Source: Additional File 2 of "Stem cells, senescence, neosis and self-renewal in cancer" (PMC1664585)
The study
The authors review how cells that have stopped dividing, through ageing or DNA damage, relate to tumour growth. Their own work used computerized video time-lapse microscopy to follow single cells in culture after exposure to DNA-damaging agents, and to record what individual large, senescent-looking cells do.

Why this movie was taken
It follows one multinucleate and/or polyploid giant cell (MN/PG) that formed after irradiation of C3H10T1/2 mouse cells. The radiation dose and the day after irradiation are not given for this clip. It is a single greyscale transmitted-light view, phase contrast by its appearance, with no fluorescent marker. A clock is printed at the top left, running from Fri Jun 1 14:05 to Tue Jun 5 17:07, 2001, about 99 h. The paper says images were recorded every 10 min, but the clock and 291 frames suggest about 20 min per frame here. There is no scale bar. The green strip at the right edge is not part of the specimen.

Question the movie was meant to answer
What happens to a giant cell formed after irradiation, in its nuclei, its cytoplasm and its overall shape, when it is followed for several days?

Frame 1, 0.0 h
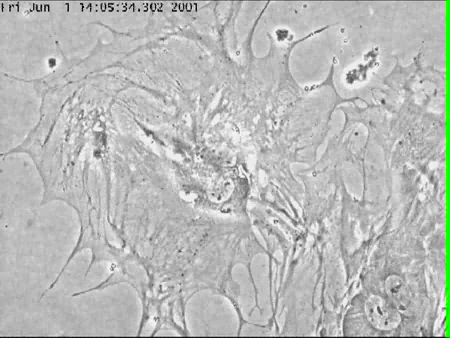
The cells here are C3H10T1/2 mouse fibroblasts, which normally spread thinly on the dish, crawl on actin-rich margins, divide and stop growing when crowded. Radiation breaks their DNA. In other work, damaged cells that fail mitosis or cytokinesis, or copy DNA without dividing, keep growing and become polyploid or multinucleate, often with a senescent appearance. The experiment asks whether such a giant is a stable endpoint, or whether its nuclei and cytoplasm reorganise over four days.

At the start the giant cell is interphase, alive and firmly attached. It spreads a broad, thin sheet around a thick, granular centre, where organelles and probably lysosomes and vacuoles crowd around a pale nucleus with dark nucleoli and an intact outline. Only that nucleus is clear; others may be hidden in the dense cytoplasm, so its nuclear number and ploidy cannot be read. Streaks through the sheet are probably stress fibres or folds under tension, and the concave free margins drawn between tapering, anchored processes fit a contractile cell pulling on its adhesions. Its borders with neighbours are hard to trace, so some of this territory may belong to other cells. A neighbour at the lower right holds two unequal nuclei, apparently in one cytoplasm, suggesting faulty division there too. The compact, dark clumps nearby are probably dead cells.

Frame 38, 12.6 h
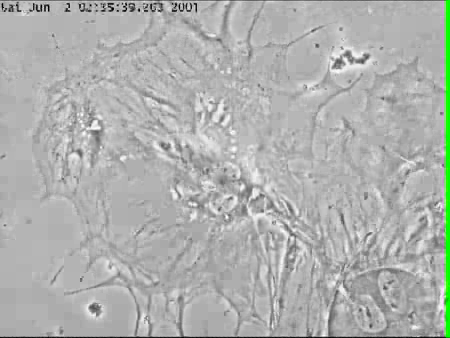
The giant cell stays in interphase and remodels its edges: no rounding, spindle or division appears. Over the first 6 h its outer left margin changes from concave arcs between pointed processes to a smoother, convex lamella with a finely ruffled rim, while the lower processes stay anchored. Actin-driven protrusion probably now outweighs contraction there, with old adhesions released. To the right, gaps in the sheet close by about 4 h as a broad, curved edge spreads toward the binucleate neighbour, though whose edge it is remains unclear.

The granular centre spreads out and looks less bulky, probably flattening. A second pale, rounded profile with dark, nucleolus-like spots becomes visible beside the clear nucleus by about 2-4 h, and a much smaller one with a single spot appears between them. The larger is probably another nucleus or lobe coming into view rather than newly formed; the small one could be a vacuole.

The neighbour keeps two nuclei with nucleoli. They become more alike in size, through flattening or growth, and after about 10 h its upper border sharpens into a bright arc, probably as that edge draws in and thickens.

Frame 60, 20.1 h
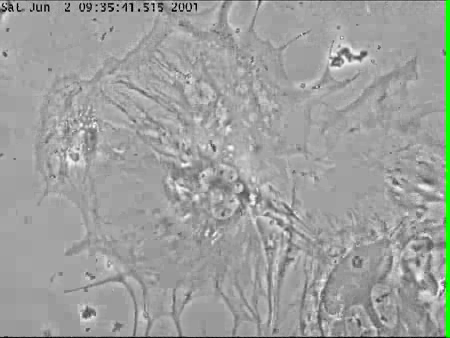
The giant cell remains in interphase and now shows itself as multinucleate or, at least, multilobed. From about 16 h, its centre resolves into a rosette of one large and several smaller pale, outlined profiles, some with dark nucleolus-like spots. This strengthens the earlier suggestion of a second nucleus; the smallest could still be vacuoles, and thin bridges may join the lobes. No mitosis precedes their appearance, so flattening and clearing of overlying organelles probably uncovered nuclei left by an earlier faulty division. The elongated, bright cytoplasmic bodies above them break up or disperse mainly after 16 h, consistent with vacuole or lysosome turnover or loss of folds.

The binucleate neighbour loses its bright upper rim between 15 and 16.4 h, then its smooth, organelle-poor cytoplasm spreads toward the giant, as if the raised edge has flattened again. Its nuclei shift slightly the other way but stay separate and intact. The upper-right sheet draws into a straight margin leading to one pointed anchor, suggesting contraction against remaining adhesions.

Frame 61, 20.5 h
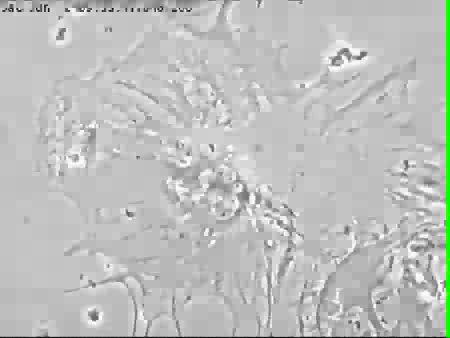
The giant cell shows no clear biological change over these roughly 20 minutes. It stays spread, attached and in interphase, with no rounding or division. Its nuclear rosette keeps its place in the granular centre, the lower processes remain anchored, and the straight upper-right margin still runs to its pointed end. Adhesion and tension across the sheet therefore appear to be holding, and its earlier flattening and edge remodelling took hours, so little would be expected in one interval.

Heavy compression in this frame erases fine texture, so the fainter nuclear outlines and the seemingly empty sheet cannot be read as nuclear breakdown, organelle loss or cell thinning. The binucleate neighbour's smooth cytoplasm still borders the giant's sheet. The small dark ring within that cytoplasm is no longer visible, but whether a vesicle moved, debris drifted off or detail was simply lost cannot be decided here.

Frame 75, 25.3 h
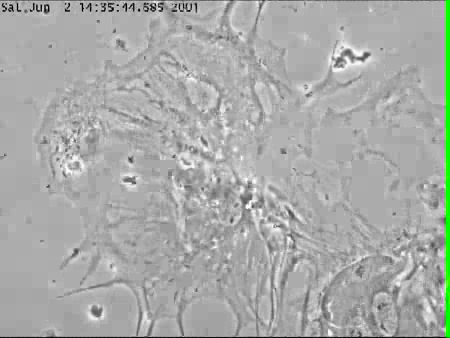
The giant cell stays in interphase, but its centre loses relief while its lower left margin comes under strain. The nuclear rosette is crisp again at 21-23 h, confirming that its faintness at 20.5 h was compression. Most of its bright outlines then fade, mainly after 23.6 h, leaving a flatter, grey, granular region; only the lowest profile keeps its outline and nucleolus-like spots, so nuclei can no longer be counted. Further flattening or organelles moving back over the nuclei could explain this; nuclear breakdown cannot be inferred.

The lower left sheet draws in around new short, pointed processes, distinct by the end, probably because contraction pulls it back between surviving adhesions. The left lamella and long anchors hold. The straight upper-right margin loses definition but keeps its tip, so tension there may have eased.

Beside the binucleate neighbour, the ridged cytoplasm smooths by about 23 h and short spikes appear along the contact, perhaps retraction fibres or filopodia. The dark spot on its smooth domain from 23.6 h could be settled debris.

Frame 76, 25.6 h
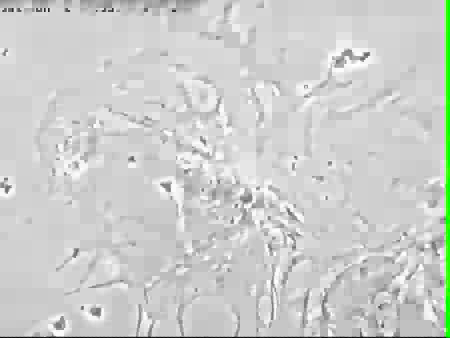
The giant cell probably does not change in these 20 minutes: it stays spread, attached and in interphase, with no sign of rounding or division. Its lower anchors, the tapering process at lower left and the newer short spike above it all keep their places, so the adhesions that resisted the earlier pull-back still hold. The dense centre and the binucleate neighbour's curved border also stay put, which argues against any sudden collapse or detachment.

An abrupt brightening and coarse compression erase the thin sheet and the nuclear outlines, so their loss says nothing about cytoplasmic thinning or nuclear breakdown.

Several compact dark clumps do shift: one beside the centre disappears while a similar one appears closer in, and others turn up at the left and lower left. They are probably loose dead-cell debris carried by fluid, perhaps after the dish was disturbed, since the attached cells did not move with them.

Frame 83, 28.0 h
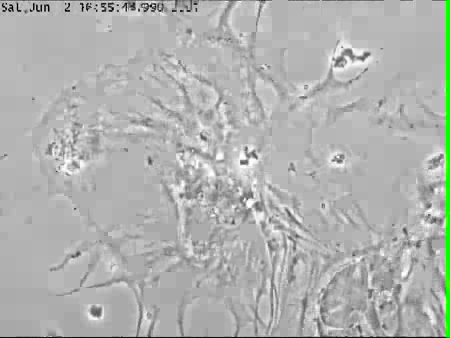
The giant cell stays alive, attached and in interphase, and its sheet survived the abrupt image change: the scalloped upper-left rim and concave lower-left margin are clear again by 27.3-27.7 h. A small bright body becomes distinct beside the nuclei from about 26.6 h, at the base of the ridges running toward the neighbour, where only irregular bright folds were seen before. It may be a thickened fold, a young vacuole or a cell fragment.

Long streaks fan from the granular centre into the upper-left lamella and stay in place once resolved. They are probably stress fibres or tension folds linking the cell body to peripheral adhesions. The pale oval among them, with a darker spot, could be a nucleus or a thin area; neither rounding nor division appears. The forked lower-left processes also hold.

The binucleate neighbour's smooth domain becomes creased by about 27.3 h inside a bright border, perhaps because it contracts or folds, although returning detail may contribute. Its two nuclei cannot be followed reliably here.

Several dark clumps change position until about 26.6 h. By 27.3 h one rests over the giant's centre and another to its right, where both remain, supporting settling debris. Whether the first has stuck to the cell is unknown.

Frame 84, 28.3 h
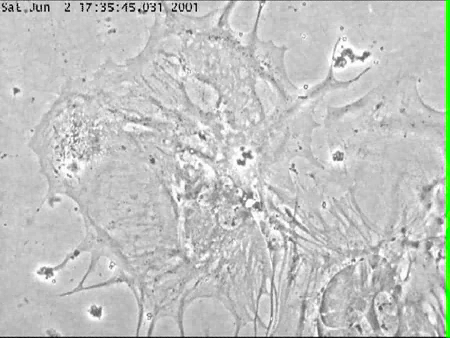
The giant cell shows no definite change of state: it remains spread, attached and in interphase, and recovered image detail explains most of the difference. By the printed clock the frame is at 27.5 h, and the interval is about 20 minutes once the earlier stamp, left over from the frame before, is set aside. Several rounded, outlined profiles with dark nucleolus-like spots are visible again in its granular centre, so the fading after 23.6 h was not nuclear breakdown. They support a multinucleate or multilobed cell, though overlying vacuoles still prevent a count. The small bright body beside them is crisp, so it is a real structure rather than a compression artefact.

A thin, finely streaked sheet is continuous from this centre to the left margin, whose concave arcs between anchored processes fit sustained contractile tension. The pale oval in the upper sheet looks smooth, lacks clear nucleoli and has a similar neighbour, so a thin area or gap is at least as likely as a nucleus.

The binucleate neighbour keeps its curved border, and one nucleus with nucleoli is clear; the second remains uncertain. The clump over the giant's centre persists, which may mean it has adhered.

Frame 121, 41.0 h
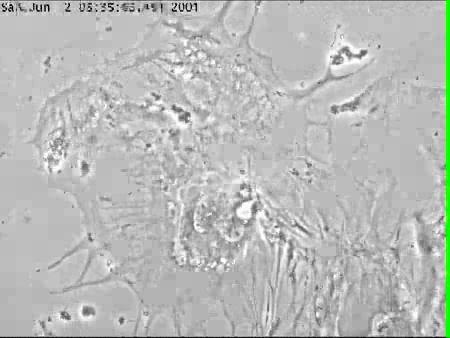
The giant cell stays in interphase, without rounding or division, and reorganises its interior around the nuclei. From about 32 h its nuclear profiles gather behind one curved, scalloped outline, and by 41 h at least two outlined lobes or nuclei remain. A granular territory with a beaded lower rim now surrounds them, perhaps vesicles or lysosomes concentrating there. The bright body beside them enlarges; it could be a swelling vacuole, a thickened fold or a rounded cell fragment.

The long streaks through the upper sheet mostly fade after about 32 h, suggesting that stress fibres or folds there relaxed, while the lower-left anchors hold. The clump over the centre travels steadily toward the upper left, unlike the drifting debris, so it is probably attached to or inside moving cytoplasm.

The binucleate neighbour loses its curved border after 32 h, and only one nucleus is evident, near the lower edge, by 41 h. It probably shifted out of view as the contact remodelled; death is not shown.

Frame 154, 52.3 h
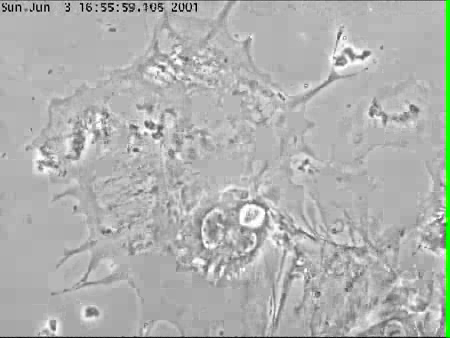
The giant cell stays in interphase and appears to draw its central cytoplasm into a thicker, more compact body around the nuclei. The granular territory narrows and its outline darkens. From about 48 h its lower rim breaks into short, bright radial ridges, as if the cortex there is contracting against remaining attachments. Two curved nuclear outlines with dark spots sharpen but persist, with no sign of division or nuclear fragmentation; they could still be lobes of one nucleus.

The bright body beside them elarges and elongates until about 46 h, then rounds into a bright ring with a grey interior by 50.5 h. That makes a simple fold less likely and favours a swelling vacuole or a rounded, possibly engulfed, cell fragment.

The left margin becomes more scalloped and short spikes appear mainly after 48 h, suggesting retraction between surviving adhesions. The travelling clump drifts left and separates into granules, which fits cell-associated material. Labels here run about 1.5 h ahead of the printed clock.

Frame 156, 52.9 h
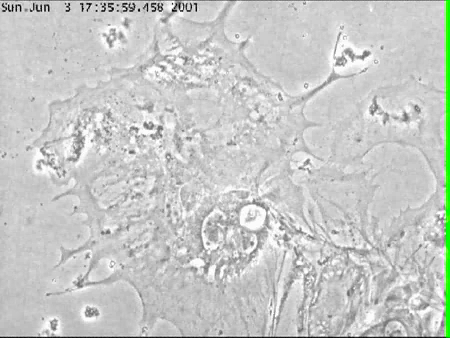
The giant cell shows no definite change of state over about 40 minutes by the printed clock. It stays spread, attached and in interphase, and most of the apparent difference is fine detail returning after heavy compression. The two curved nuclear outlines, the radial ridges below them and the lower-left anchors keep their places, so the compact centre and its attachments are holding, with no rounding or nuclear fragmentation.

The bright body beside the nuclei clearly encloses irregular dark material, which fits a vacuole with contents or an engulfed fragment better than an empty, fluid-filled vacuole. A fainter outlined profile lies just up and left of the nuclei. It could be another nucleus, but it lacks clear nucleoli.

The thin sheet is continuous and streaked below the centre. To the right, concave edges between pointed tips suggest tension, and a rounded, probably cell-free gap separates the sheet from its neighbours. Traces of that gap's border were already present, so it did not open suddenly.

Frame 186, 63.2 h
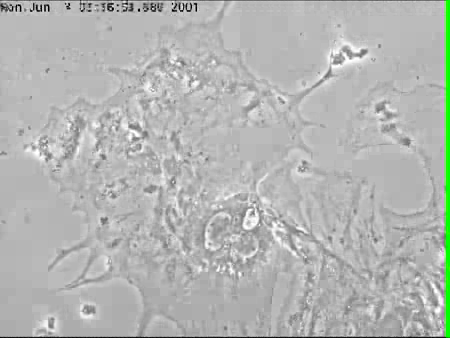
The giant cell stays alive, attached and in interphase while its thick centre appears to relax. The bright body beside the nuclei keeps its size until about 56 h, then shrinks over several hours to a narrow teardrop roughly half as wide. A simple vacuole could be losing fluid, or an engulfed fragment could be being digested; the slow loss fits either better than sudden rupture. The radial ridges below the nuclei shorten into small beads and the surrounding dark rim softens, suggesting that the earlier contraction has eased and the centre is flattening.

The nuclear outlines persist as a large, kidney-shaped profile and a smaller rounded one. Their edges nearly meet around 58-61.5 h, so one lobed nucleus remains possible; nothing shows division or fragmentation.

The folded cytoplasm near the upper margin breaks into granules after about 56 h as that margin draws into deeper concavities and a pointed spike. Several small left-side spikes disappear, but the forked lower-left anchors hold, so edge adhesions are still being replaced locally.

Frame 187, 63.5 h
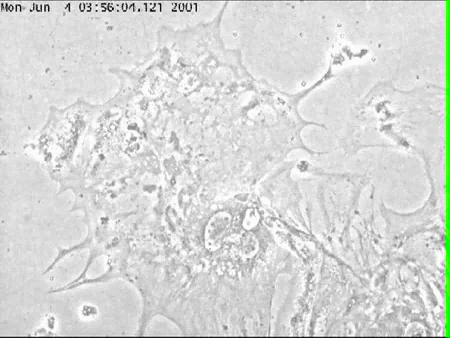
The giant cell shows no definite change of state over about 20 minutes, the earlier clock stamp being too garbled to set the interval itself. It stays spread, attached and in interphase, and most of the apparent change is fine detail returning after heavy compression. The kidney-shaped profile again shows dark spots that are probably nucleoli, so it is best read as an intact nucleus. The rounder profile beside it keeps its outline, but granules obscure its interior, and whether the two connect remains open. The teardrop body holds its reduced size and still has grey contents, so its shrinkage was not followed by rapid collapse.

Many small, rounded profiles surround the nuclei, probably vacuoles or lysosomes that compression had hidden. Such crowding is common in senescent-looking cells, but this movie cannot identify them.

The forked lower-left anchors hold. To the right, fine ridges fan through the thin sheet and the rounded gap keeps its border, suggesting that tension and adhesion remain balanced. An oval outline in the crowded lower-right cells may be a neighbour's nucleus, but it cannot be matched to the earlier binucleate cell.

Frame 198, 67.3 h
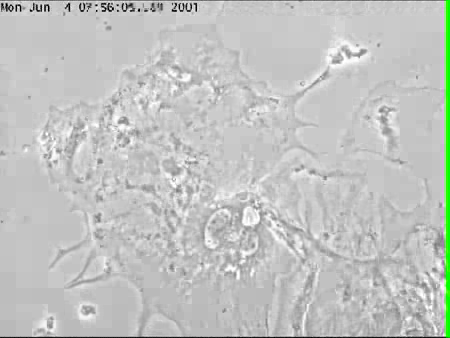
The giant cell stays in interphase while its free edges pull in and its contact on the lower right is reshaped. The forked lower-left processes are still attached, but their tips retreat toward the cell, the lower one most clearly. The upper-left spike disappears and the far-left margin draws in, so contraction is probably winning locally as adhesions release. Bright radial ridges reappear below the nuclei from about 65 h, suggesting that central tension has partly returned, although compression affects how strongly they show.

On the lower right, the straight ridge running from the centre bends into a smooth concave border by about 66.6 h, and the fan of ridges above it shortens. The sheet and crowded neighbours are probably pulling against each other there, but I cannot assign the edge to one cell. The nearby clump stretches into a row of granules along the margin, as cell-associated material would.

The kidney-shaped nucleus and its rounder companion persist. The bright body becomes squatter but does not collapse.

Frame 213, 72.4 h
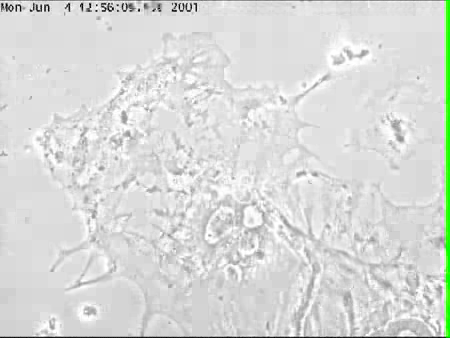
The giant cell stays in interphase with no sign of division, while its cytoplasm vacuolates further and its left side pulls in. Below the nuclei, one of the bright radial ridges curls into an arch by about 69 h and closes into a small ring by 72.4 h. Some of these ridges may therefore have been edges of developing vacuoles rather than purely the cortical contraction I proposed. The kidney-shaped nucleus becomes more oval but keeps its outline, as does its rounder companion, and the bright body persists.

Under the upper margin, the sheet gathers from about 69.7 h into bright elongated bodies, probably folds or vacuoles, and the left cytoplasm coarsens, fitting retraction. The lower-left tips hold while the web between them clears, leaving a taut frame of strands.

On the lower right, the smooth concave border loses definition after 71 h and the nearby granules regather into a clump. A large rounded outline emerges below from about 70 h, possibly a neighbour or its nucleus.

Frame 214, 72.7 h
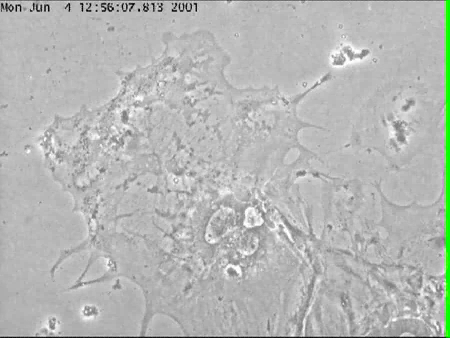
The giant cell shows no definite change of state over this interval; it stays spread, attached and in interphase. Nearly all the difference is fine detail returning after compression. The larger nucleus keeps a complete outline with dark internal spots, probably nucleoli, and its rounder companion persists, so there is still no sign of division or fragmentation. The small ring below them now shows dark material inside a bright rim, which favours a vacuole with contents, perhaps a lysosome or engulfed debris, over a fold.

The bright elongated bodies I described under the upper margin are not clear here, so compression probably exaggerated them; that area looks like a thin lamella with scattered granules and vacuoles.

The lower-left strands hold around clear spaces. On the right, the gap's lower edge resolves into two concave arcs meeting at a cusp, as expected where tense cytoplasm is held by a surviving adhesion. Thin cytoplasm also seems to border the gap above, so it is smaller than it looked.

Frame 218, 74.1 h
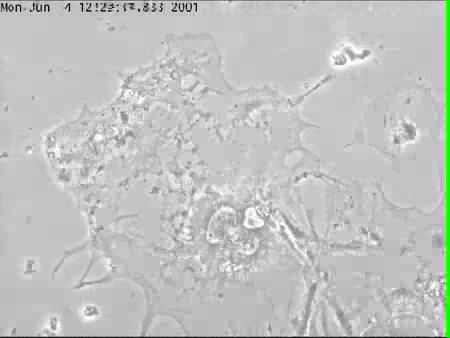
The giant cell stays spread, attached and in interphase, while tension along its lower-right contact is probably being redistributed. Below the bend in the ridge running from the centre, the single band seen at 72.7 h gives way, gradually from about 73.1 h, to several straight ridges that diverge toward the crowded neighbours. They are probably folds or actin bundles pulled between cells, although their ownership is unclear.

The two dark clumps bordering the clear arch nearby spread into a beaded row along that margin by 74.1 h, having regathered earlier. Such repeated rearrangement fits material attached to a moving edge, not loose debris.

The larger nucleus keeps its outline, and the bright body beside it persists. The vacuole-like ring below them changes shape from about 73.4 h and is no longer distinct at the end. Compression hides whether it collapsed, opened or simply blurred, and also accounts for the faint companion nucleus. The lower-left anchors and the cusp below the right-hand gap hold, so adhesion has not failed generally.

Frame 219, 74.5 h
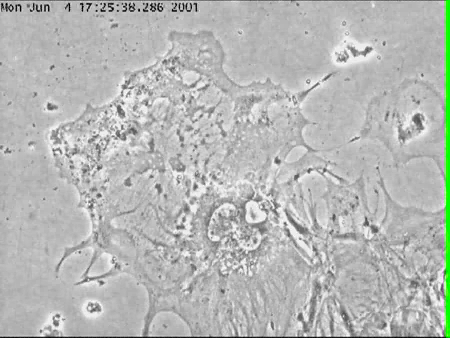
The giant cell remains spread, attached and in interphase across a break in the recording. Counted on at 20 minutes per frame from the last clear stamp at 72.7 h, the printed clock puts about three hours between these two frames rather than the labelled 0.4 h, and the whole field, fixed debris included, has shifted slightly. Returned detail exaggerates the difference, but fine structure has also moved, much as it does over a few hours elsewhere in the film. The forked lower-left processes, the upper-right anchor and the beaded arch hold, so adhesion outlasts this internal movement.

The nuclear region persists as a large curved profile and a smaller rounded one, both with dark spots, separated by granular cytoplasm. The smaller profile is the companion nucleus or lobe, faint at 74.1 h but still in its place. The vacuole-like ring that lay below it is gone, replaced by a rim of beads and short radial ridges, so that structure was transient, as a vacuole or a curled ridge could be.

The bright body is slightly larger and keeps a grey interior, so its contents are not being cleared quickly. Fine streaks fan through the sheet below, probably stress fibres or tension folds. A thin strand spans the right-hand gap toward a neighbour, though it may have been hidden before.

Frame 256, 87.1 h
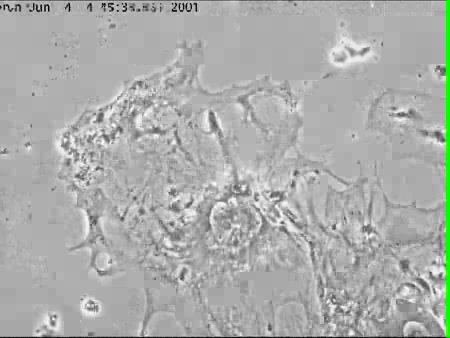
The giant cell stays in interphase, but its bright body swells, empties and disappears while the surrounding sheet pulls into cords. The body enlarges after 74.5 h into a smooth, round profile about half as wide as the nuclear cluster by 80.6 h. It then loses roughly 40% of its area within one frame interval, about 20 minutes, and a smaller ring with granular contents fades until it is gone by about 83.3 h. Slow swelling followed by abrupt partial loss favours a fluid-filled vacuole that burst, emptied inside the cell or discharged outside. The contents left in the ring mean an engulfed fragment is not excluded.

The two nuclear profiles draw together into one rounder cluster as the body vanishes, the smaller one extending toward the space it leaves, perhaps because it is no longer displaced. From about 84 h a small rounded profile with a dark spot sits in the notch between them; it could be a nuclear lobe, micronucleus or vacuole. There is no sign of division.

The upper lobe narrows, the upper-right process fades after 80.6 h and the lower-left processes shorten, so contraction is probably outpacing adhesion. A dark node under the upper margin, visible by about 82 h, lengthens from about 84 h into a thick-ended cord that reaches the nuclear region by 87.1 h. It is probably gathered cytoplasm or bundled actin under tension. The cell remains attached.

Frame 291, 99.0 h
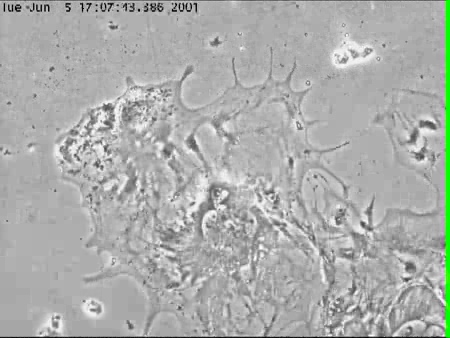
The giant cell ends the film alive, attached and in interphase, as its upper sheet retracts around persistent adhesions. From about 91 h slender spikes stand out along the upper margin. Once resolved, the tallest roughly keeps its tip while the edge beside it becomes more concave, fitting a retraction fibre; its left-hand neighbour lengthens outward with a bending tip, more like a protrusion. The older upper process shortens to a club-shaped stub, and a thin process appears toward the right-hand neighbour during the last two hours. Lower left, the looped process opens by about 90-91 h, and from about 92 h a process beside its remnant extends outward until the end, so protrusion continues even as the sheet draws in.

The thick-ended cord shortens and its head joins a strand from the upper sheet by 97 h, fitting contracting, gathered cytoplasm. The rim around the nuclei darkens. A small bright body above them, perhaps a vacuole or bleb, enlarges until about 94 h and then shrinks to an irregular, darker-centred remnant, a smaller version of the earlier swelling and loss.

The rounded nuclear cluster persists, with the small spotted profile still on its edge, although its nuclear number stays unresolved. Across the film, its nuclei and cytoplasm reorganise repeatedly, without visible division, fragmentation or death.

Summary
C3H10T1/2 fibroblasts stay spread by balancing actin-driven protrusion and contraction against adhesion. Irradiated cells that skip or fail division can keep growing as giants. This giant stayed attached and in interphase for about 99 h. Its left edge smoothed into a lamella over the first 6 h, then became scalloped and drew in around persistent anchors.

A second nuclear profile was visible within about 4 h and a rosette of several by 16 h, as overlying cytoplasm cleared; no mitosis preceded them. Between 41 and 52 h the central cytoplasm compacted around the nuclei, then partly relaxed by 63 h. A bright, vacuole-like body appeared beside them from about 27 h, enlarged, rounded by 50.5 h, shrank after 56 h, swelled again after 74.5 h, abruptly lost about 40% of its area after 80.6 h and was gone by about 83.3 h. The nuclear profiles drew into a rounder cluster as it went. From 84 h the upper sheet gathered into a cord, and from 91 h it retracted between slender spikes, while a new lower-left process extended. Labels run up to about 2 h ahead of the clock by 74.1 h; a break of about 3 h follows, after which they run under 1 h behind.

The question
The movie answers this partly. Shape and cytoplasm are answered fairly clearly: the giant neither divided nor visibly died, but kept remodelling. Comparing 0, 52.9 and 99.0 h shows its broad upper territory drawing back and its granular cytoplasm redistributing; 52.9, 72.4 and 99.0 h show the large bright body present, then absent. No small daughter cell is seen budding off, as reported for some irradiated tumour giants elsewhere (PMC8334289).

The nuclei are answered less well. Outlined profiles with nucleolus-like spots at 52.9 and 72.4 h, and the cluster at 99.0 h, support a multinucleate or multilobed cell that rearranges without visible fragmentation. Nuclear number, fusion and ploidy cannot be read. The cell's origin and fate lie outside the film, and compression, as at 25.6 h, hides detail.

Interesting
1. The bright body swelled, shrank, swelled again and vanished as the nuclear profiles came together. It may be a fluid-filled vacuole that displaced the nuclei. I am confident of the size changes, moderately of the vacuole, and unsure of the link. Dextran uptake, LAMP1 and nuclear-envelope markers, with PIKfyve inhibition to perturb vacuole size, could test it. The same envelope marker, with a DNA dye, would show whether the small spotted profile on the cluster from 84 h is nuclear.

2. A dark clump over the cell travelled toward the upper left and broke into granules, and granular material fills the left lobe at 99.0 h. The giant may capture dead-cell debris or transport lysosomes there. Movement is fairly clear; uptake is a guess. Labelled debris, pH-sensitive dyes and confocal sections would distinguish internal from surface material.

3. The centre compacted, with radial ridges, then relaxed over many hours while distant anchors held. This could be slow, local actomyosin contraction, though some ridges may be vacuole edges. Confidence is low to moderate. Live actin and myosin imaging, traction-force microscopy and ROCK inhibition could test it.

